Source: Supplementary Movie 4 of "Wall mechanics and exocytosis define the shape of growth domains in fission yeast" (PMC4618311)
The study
The authors combine live imaging of Schizosaccharomyces pombe, a rod-shaped walled yeast, with mechanical modelling to ask how the shape of the growing cell ends is set by cell wall mechanics and by the proteins involved in growth.

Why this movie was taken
It is part of the measurement of the wall's elastic properties. Fluorescent quantum dots (Qdots) are attached to the outside of the cell wall through biotinylated lectin and serve as fixed marks on it. Cells sit in a glass-bottom dish in growth medium (YES), and drops of medium with 2 M sorbitol are added every 10 s, up to about 1 M sorbitol, to draw water out and lower turgor pressure. Single panel, Qdot fluorescence only, shown with inverted contrast (dark spots are Qdots). The strain is not stated for this movie. 7 frames, 10 s apart; no clock is printed. Scale bar 5 µm.

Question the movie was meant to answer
Do the size and shape of the cells and the positions of the wall marks change as sorbitol is added, and if so, by how much and in which directions?

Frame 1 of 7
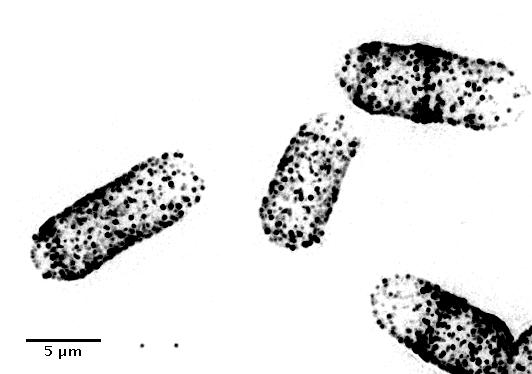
These fission yeast cells are pressure vessels. A thin elastic wall of glucans and galactomannan surrounds each rod, and turgor, put at roughly a megapascal or more in other work, holds it under tension. Normally, osmotically held water stretches the wall while polarized secretion and wall synthesis extend the poles; the flanks largely keep their width. The lectin, probably bound to the sugars of the outer galactomannan, fixes Qdots to the wall, so their spacing can report local strain. Sorbitol will draw water out, and what shrinks will show how far turgor had stretched the wall in each direction.

At this starting point the cells look inflated, with smooth, convex outlines, about 9–13 µm long and 4.5–5 µm wide. Qdots crowd the flanks but are sparse at several poles, which probably carry wall added since labelling, although weaker lectin binding could also explain this. A dense belt around one cell's middle may be a scar from an earlier division, or a patch of wall that binds more lectin. The notched cell in the corner may be separating from its sister. Two Qdots lying off the cells, probably on the glass, can help distinguish wall shrinkage from stage drift. One frame cannot yet show strain.

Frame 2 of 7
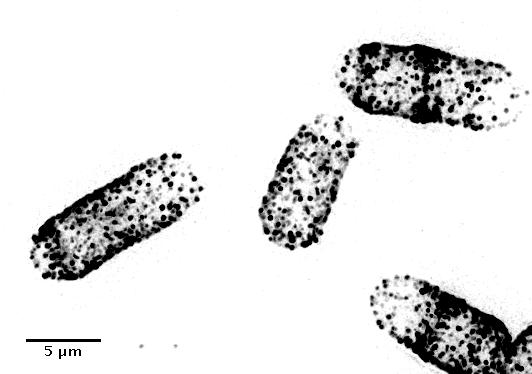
Turgor is only starting to fall: the walls remain taut and the cells rod-shaped, with smooth convex poles and no buckling. The isolated Qdots on the glass have moved by less than 0.1 µm, and most wall marks move along with them, so much of the apparent motion is stage drift. Beyond that, wall marks draw together slightly in all four cells, by about 0.6–0.9% along the axis and 0.7–1.4% across it, which is roughly 0.1 µm of length and 0.03–0.06 µm of width. The spacing of the two glass marks does not shrink, so this is not a change of scale.

The change is tiny, but its agreement across cells makes it probably the first elastic recoil as water starts to leave, and it already involves both directions. Sorbitol may still be mixing toward the cells, and a wall under high tension should shrink gradually as pressure falls. Individual Qdots brighten or fade, but probably through blinking or focus (both glass marks dim together), not loss from the wall. The dense belt keeps its place along its cell, consistent with marks anchored in the wall.

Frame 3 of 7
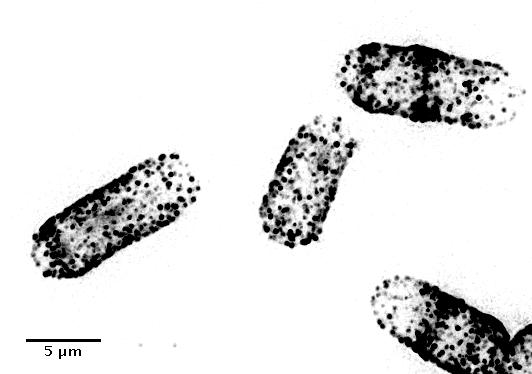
The walls are now recoiling in both directions as sorbitol draws water out and turgor falls. Both poles of each fully visible cell move toward the cell body, and once the small drift of the glass marks is subtracted, these cells have shortened by about 0.15–0.3 µm, or 2–2.5% in 10 s. Tip growth in this species adds only about 0.01 µm in 10 s, so it cannot account for the change.

The cells narrow too: marks draw together across the cell by 2–2.4% in all four cells, which means about 0.1 µm less width, and the flank-to-flank distance falls to match. Axial and circumferential recoil are therefore about equal so far. Both directions shrink more than twice as much as in the first 10 s.

Wall marks keep their neighbours and the dense belt keeps its place, so the existing wall is probably contracting as an elastic sheet, not being removed or remodelled. The poles remain convex and no wall buckles, which suggests that some turgor remains.

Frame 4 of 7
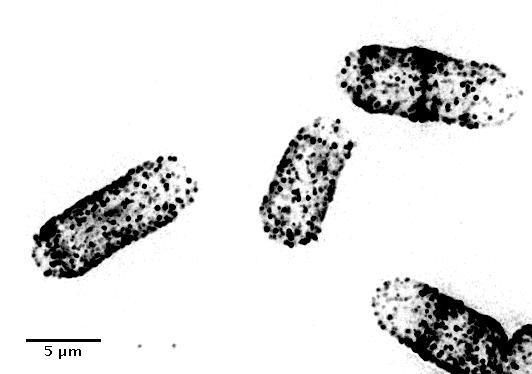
The walls keep recoiling as more sorbitol draws out water and turgor falls. With the drift of the two glass marks removed, each of the three fully visible cells has shortened by roughly another 0.15–0.25 µm, close to 2%, so shortening continues at about the previous step's pace and the total comes to roughly 5%. Circumferential recoil is now slightly ahead: marks on the flanks and faces draw together across every cell by 2.4–3%, which narrows the cells by another 0.1–0.15 µm and brings the total loss of width to about 5.5–6%.

Recognizable marks at the poles travel inward with their neighbours, and the dense belt stays in place along its cell, so the wall is probably relaxing as a sheet. A continued contraction with each addition fits a wall whose elastic tension still balances the remaining turgor: the poles stay convex and no flank buckles. In a pressurized tube the hoop tension is about twice the axial tension, so the wall should recoil more in width than in length; the excess seen here is small. Spots newly sharp on the cell faces probably reflect blinking or a change in focus, perhaps as the cells shrink in height, rather than new binding.

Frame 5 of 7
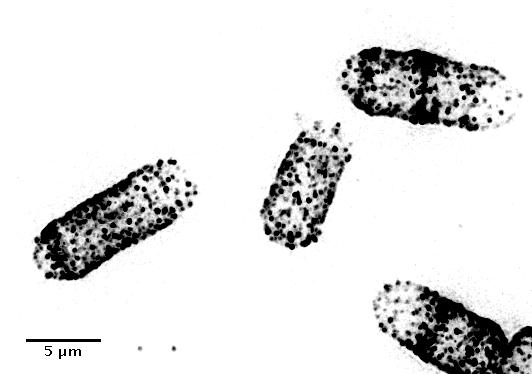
The walls go on contracting, by a smaller step this time. After subtracting the glass marks' drift of nearly 0.2 µm, the three fully visible cells have each shortened by about 0.1 µm, or 1%, half the previous step, bringing the total to roughly 5–6%. All four cells show the same slowing in their wall marks, so it is probably real. Turgor may have fallen less because of slow mixing, or because the protoplasm resists further water loss as its solutes concentrate; nothing here separates these.

Width falls by another 1–1.7%, or 0.05–0.1 µm, and now totals about 6.5–7.5%. Circumferential recoil therefore slows along with axial recoil but stays slightly ahead of it, as expected if both follow the same drop in pressure. Marks beside the dense belt keep their arrangement, still consistent with elastic contraction.

The sparsely marked upper pole of the central cell keeps its pattern of marks. The faint spot just beyond that pole lies off the wall and may be a loose Qdot; it is not evidence of wall rupture.

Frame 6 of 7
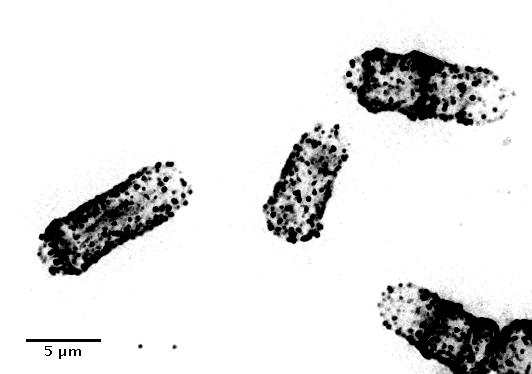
The cells have now lost much of their remaining turgor. Over this step each of the three fully visible cells shortens by roughly 0.5–0.8 µm, about 6%, as much as all earlier steps combined, bringing the total to around 11–12%. Sorbitol may have mixed in abruptly; this argues against the earlier idea that concentrated protoplasm was already limiting water loss.

The larger change is in width: wall marks draw together across all four cells by about 9–11%, narrowing the bodies by 0.4–0.5 µm and bringing the total to about 16%. Circumferential recoil now clearly exceeds axial recoil, as expected where hoop tension had been the greater.

Part of the narrowing is inward bending. In the belted cell the flanks sink between the belt and the dense shoulder near one pole, the corner cell's flanks become uneven, and the left and central cells are left with one shoulder wider than the body. Inward-curving wall suggests that tension is nearly gone there and that shrinking protoplasm may be pulling the wall in. The ridges may be stiffer or thicker wall at old scars, so the narrowest sites overstate elastic strain.

The poles stay rounded, and the central cell's upper-pole marks keep their pattern, so there is no sign of rupture.

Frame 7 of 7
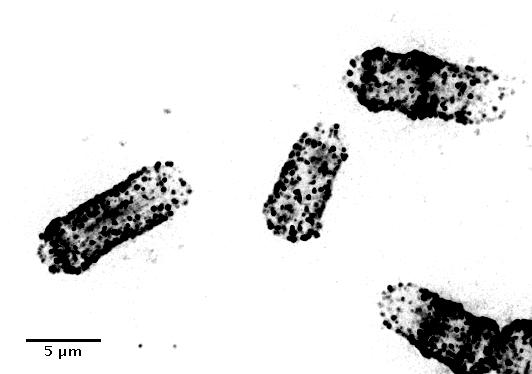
The walls have almost stopped contracting. Pole-to-pole lengths of the three fully visible cells and the width at the dense belt match the last frame to within about 0.1 µm, and wall marks draw together by no more than about 1% further. Total recoil stays near 11–13% in length and 16–17% in width. The abrupt recoil of the previous step has given way to a plateau, as expected if turgor is nearly gone and the wall is close to its relaxed size. It could also mean that little extra sorbitol reached the cells, although fission yeast protoplasts already match intact-cell volume at about 0.4 M sorbitol (PMC9410708), well below the 1 M reached here. If the relaxed state has been reached, turgor had stretched the wall by roughly 12–15% in length and up to about 20% in width, the latter exaggerated where flanks bend in.

The sunken flanks beside the belt neither deepen nor fill out, and there is no sign of re-inflation. In other work, fission yeast recovers volume gradually by making glycerol, with little effect expected within a minute (PMC9410708).

Wall marks keep their neighbours, consistent with elastic release without remodelling. Changes in spots on the cell faces probably reflect focus, since the glass marks also dim. The faint new spots off the cells may be loose Qdots.

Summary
Fission yeast cells are held inflated by turgor, which stretches an elastic wall. Sorbitol draws water out and pressure falls, so the wall recoils and its attached Qdots move with it. At 0 s the cells are smooth rods about 9–13 µm long. At 10 s shrinkage is barely detectable, about 1% in each direction. At 20 and 30 s length and width each fall by another 2–3% per step; at 40 s the step is halved, and totals reach 5–6% in length and about 7% in width. Between 40 and 50 s the cells abruptly lose another 6% or so of length and about 10% of width, and some flanks sink in. From 50 to 60 s they nearly hold steady at about 11–13% shortening and 16–17% narrowing. Wall marks largely keep their neighbours throughout, and tip growth is far too slow to matter here. This fits elastic release of existing wall, with turgor probably close to zero at the end. Without re-inflation, though, reversibility is not shown.

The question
Largely answered. The cells shrink and their wall marks draw together in both directions. Lengths fall by roughly 1.1–1.6 µm (11–13%) and body widths by about 0.7–0.9 µm (16–17%), progressively in frames 2–5, with the largest step at frame 6 and a near-plateau at frame 7. All four cells agree. Width recoils more than length: the ratio is about 1.2 up to frame 5 and about 1.4 at the end. The belted cell loses about 0.6–0.8 µm (11–16%) at its belt. Shape stays rod-like with rounded poles, but the rods become relatively thinner, and flanks become uneven in frames 6–7. The glass marks rule out drift or a change of scale as the cause. What remains open is how much of the final narrowing is elastic strain and how much inward bending, the strain along the depth axis, and the elastic modulus, because turgor was not measured.

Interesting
Width recoils more than length, but by less than simple theory predicts. In a thin, uniform, isotropic pressurized tube, hoop strain should be at least twice axial strain; here the ratio is about 1.2 before flanks sink and about 1.4–1.5 after. The wall may be stiffer circumferentially, perhaps through glucan alignment, or respond nonlinearly at these large strains. The greater narrowing is clear; the cause is a guess. Test: track Qdots in 3D and repeat in glucan synthase mutants.

Sparsely marked poles shrink as caps. In the belted and corner cells, the distance from the pole to the dense marks falls by about 15% by 50 s, close to the loss of width. A dome that narrows should also lose height, so this need not mean softer new wall; marks tracked across those end regions shorten by only about 10%, no more than the body. Low confidence, because few marks lie on the caps. Test: compare growing and non-growing ends using a tip-growth marker, and measure wall thickness by electron microscopy.

Some dense bands stand out as ridges at 50–60 s. Dense shoulders near the pole of the left and belted cells narrow by only about 10%, against 16–18% for most of the body between. They may be thicker or stiffer scar wall, or support from the nearby dome, or the protoplast may pull unevenly on the wall. The ridges are clear; the cause is a guess. Test: stain scars with calcofluor, image the membrane during shock, and probe stiffness by atomic force microscopy.

